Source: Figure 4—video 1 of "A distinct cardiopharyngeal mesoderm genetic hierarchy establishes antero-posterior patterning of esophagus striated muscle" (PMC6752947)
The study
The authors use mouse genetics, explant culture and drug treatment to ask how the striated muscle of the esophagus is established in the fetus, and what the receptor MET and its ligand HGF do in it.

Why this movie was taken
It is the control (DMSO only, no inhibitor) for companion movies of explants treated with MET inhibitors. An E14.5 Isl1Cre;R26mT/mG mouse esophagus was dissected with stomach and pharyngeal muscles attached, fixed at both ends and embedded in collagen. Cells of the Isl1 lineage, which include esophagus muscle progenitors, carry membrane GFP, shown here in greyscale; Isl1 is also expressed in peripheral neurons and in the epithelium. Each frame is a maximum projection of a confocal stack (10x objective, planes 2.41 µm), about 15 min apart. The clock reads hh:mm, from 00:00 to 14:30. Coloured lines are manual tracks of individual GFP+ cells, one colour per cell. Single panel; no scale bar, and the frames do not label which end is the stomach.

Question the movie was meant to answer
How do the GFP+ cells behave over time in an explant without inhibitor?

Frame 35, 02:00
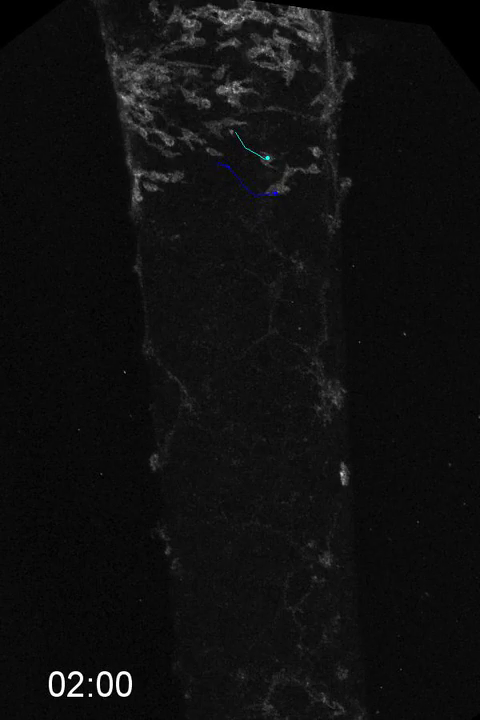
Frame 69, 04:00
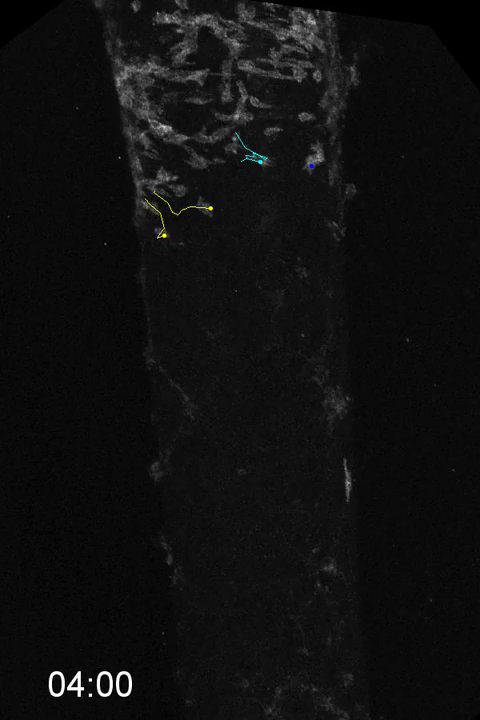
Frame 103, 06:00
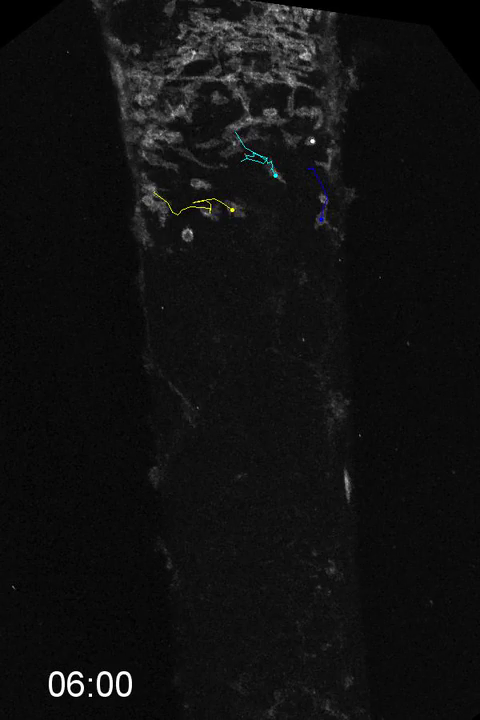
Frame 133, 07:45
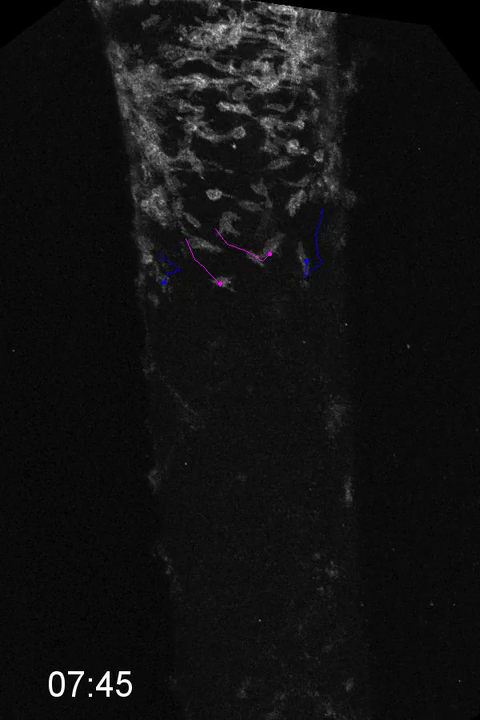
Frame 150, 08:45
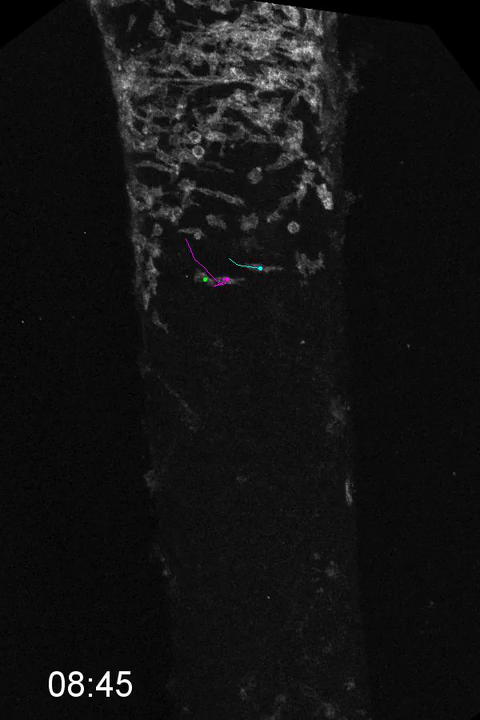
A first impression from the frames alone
Progenitors align around the wall in the crowd, but colonization is gained by brief lengthwise runs at the sparse front. Seen: crowd cells, rounded at the start, become elongated mainly around the tube from about 01:30 and strongly so by 08:30-09:00. The front stays nearly level while its cells move crosswise, then gains ground in short axial runs (about 04:45-06:00, 09:45-10:00, 12:15-13:00). Inference: the wall may supply a circumferential contact-guidance template, perhaps circular smooth muscle or its matrix, so net spread would depend on rare escapes from that axis instead of a continuous outward march. Circumferential packing could also prefigure later fiber orientation. This two-axis behavior is not predicted by the background.

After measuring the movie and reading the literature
Crowd leans crosswise; lengthwise-run claim not supported
In one control explant of mouse esophagus, crowded muscle progenitors line up weakly around the tube within about an hour and a half, while the tracked front cells step in all directions with a slight bias towards the stomach, so the idea that ground is gained by special lengthwise runs is not supported.

The first reader proposed that progenitors pack around the wall in the crowd, and that colonization is gained by brief lengthwise runs at the front. Three tests that the claim needs are missing: movement within the crowd, a chance model for bursts of the front, and any label of the wall. The cause is therefore untested.

The first half holds weakly, in the one control explant. In the central wall, crowd structures lean crosswise (S = 0.22, CI 0.21-0.25), positively at 30 of 30 sampled times. The order is near zero at the start, reaches 0.28 by 1.5 h and does not strengthen later, contrary to the reader. The measure flips when the image is rotated and reads near zero in this movie's empty tissue. How sharply it falls towards the front depends on the front definition: gently in a check, to a lengthwise tip in a check, where neurites contaminated the front.

The second half is not supported as stated. Among 107 core steps from 22 tracks no axis is preferred (S = 0.07, CI -0.08 to 0.22), and about 66 go towards the stomach. Lengthwise steps are no longer than others, and their share of the gain fits an isotropic walk with drift in 3 of 3 movies. In the MGCD-265 movie core steps do lean lengthwise (S = -0.15), but not near the leader. Lengthwise steps dominate at the tube's sides, where projection hides movement around the wall.

Advance can still be episodic. Moving objects jump forward near 10:00 and at 12:15-13:15, 2 of the 3 claimed windows; the second jump is then lost. The overall trend is close to a line (R2 0.92-0.94), but hourly changes vary from -34 to +75 px. I cannot say whether this exceeds chance.

A circular template is not favoured. Both inhibitor movies show mainly oblique order, though the MGCD-265 control region is biased; the paper places E14.5 progenitors in the outer muscle layer, and its fixed tissue looks oblique to lengthwise. Nerve guidance was not significant.

The paper already reports changing directions, net movement to the stomach and a possible scaffold, and plots trajectories without angles. The nearest known case is enteric neural crest: random-walking solitary front cells, circumferential movement behind, with later circumferential ordering. What remains is a small alignment in one explant. Unprojected stacks with wall labels in several explants would decide it.

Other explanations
(a) Circumferential contact guidance by smooth muscle or matrix (first reader): about 15%; untested, no wall label. For: weak crosswise crowd order; steps farther back lean crosswise but not significantly (0.19, CI -0.03 to 0.41); a smooth-muscle scaffold is already proposed. Against: no crosswise bias in front steps; oblique axis in 2 of 2 inhibitor movies; E14.5 cells are reported exclusively in the outer muscle layer; Fig. 3F' tissue looks oblique to lengthwise by eye. An oblique scaffold is not excluded.
(b) Rare axial escapes at the front: about 15%. For: bursts near 10:00 and 12:15-13:15, lengthwise tip in a check. Against: step angles and lengths; top 20% of down steps give 46% of gain in the control against 52% for an exponential (57% in PF-0417903, 48% in MGCD-265).
(c) Lengthwise look at the sides as a projection effect: about 60%. Side steps are more lengthwise than core steps in 3 of 3 movies. A true preference for the lateral wall cannot be separated without the z-stack.
(d) GFP+ nerves guiding the runs: about 10%. Left-edge cells start near a neurite, but mean distance is 16.3 px against 19.8 px for shifted tracks, p = 0.18 (48 steps, 7 tracks). Low power, not excluded.
(e) Explant stretch: about 25 px early; adds to early advance, cannot explain all of it.

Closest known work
PMC4101823 (opened, nearest): enteric neural crest cells in mouse gut explants; solitary front cells fit an undirected random walk, cells well behind the front often move circumferentially, neurites serve as substrate. Same two-zone pattern; different cell type and gut region. Left as new: only the weak, early crosswise cell order in the crowd of one esophagus control explant, with movement in that crowd unmeasured.
PMC6752947 (source, opened by passages): direction changes, net caudal movement, scaffold idea; no orientation measure.
PMC8222382 (opened): isotropic-to-circumferential ordering of enteric neural crest cells with circular smooth muscle differentiation, by OrientationJ and time-lapse; different lineage, over days.
PMC4976477 (opened): review proposing smooth muscle as template for striated fibres; no live progenitor alignment in the passages read.
PMC4668666 (opened): postnatal smooth-muscle fascicle reorientation.
PMC10224984 (abstract only): mechanical forces orient skeletal muscles.

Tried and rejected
Fixed-threshold and leading-pixel fronts caught static neurites; their distance bands are unreliable, though they include results against my reading, reported above. Replaced by moving-object and contiguous-occupancy fronts; the moving-object front also fails over the whole width (R2 0.08). The oblique angle in a check had the wrong sign, corrected in checks. Leader position from tracks depends on the authors' choice of cells. Nerve guidance: not significant, low power. A few large steps carrying the gain: not found in the control.

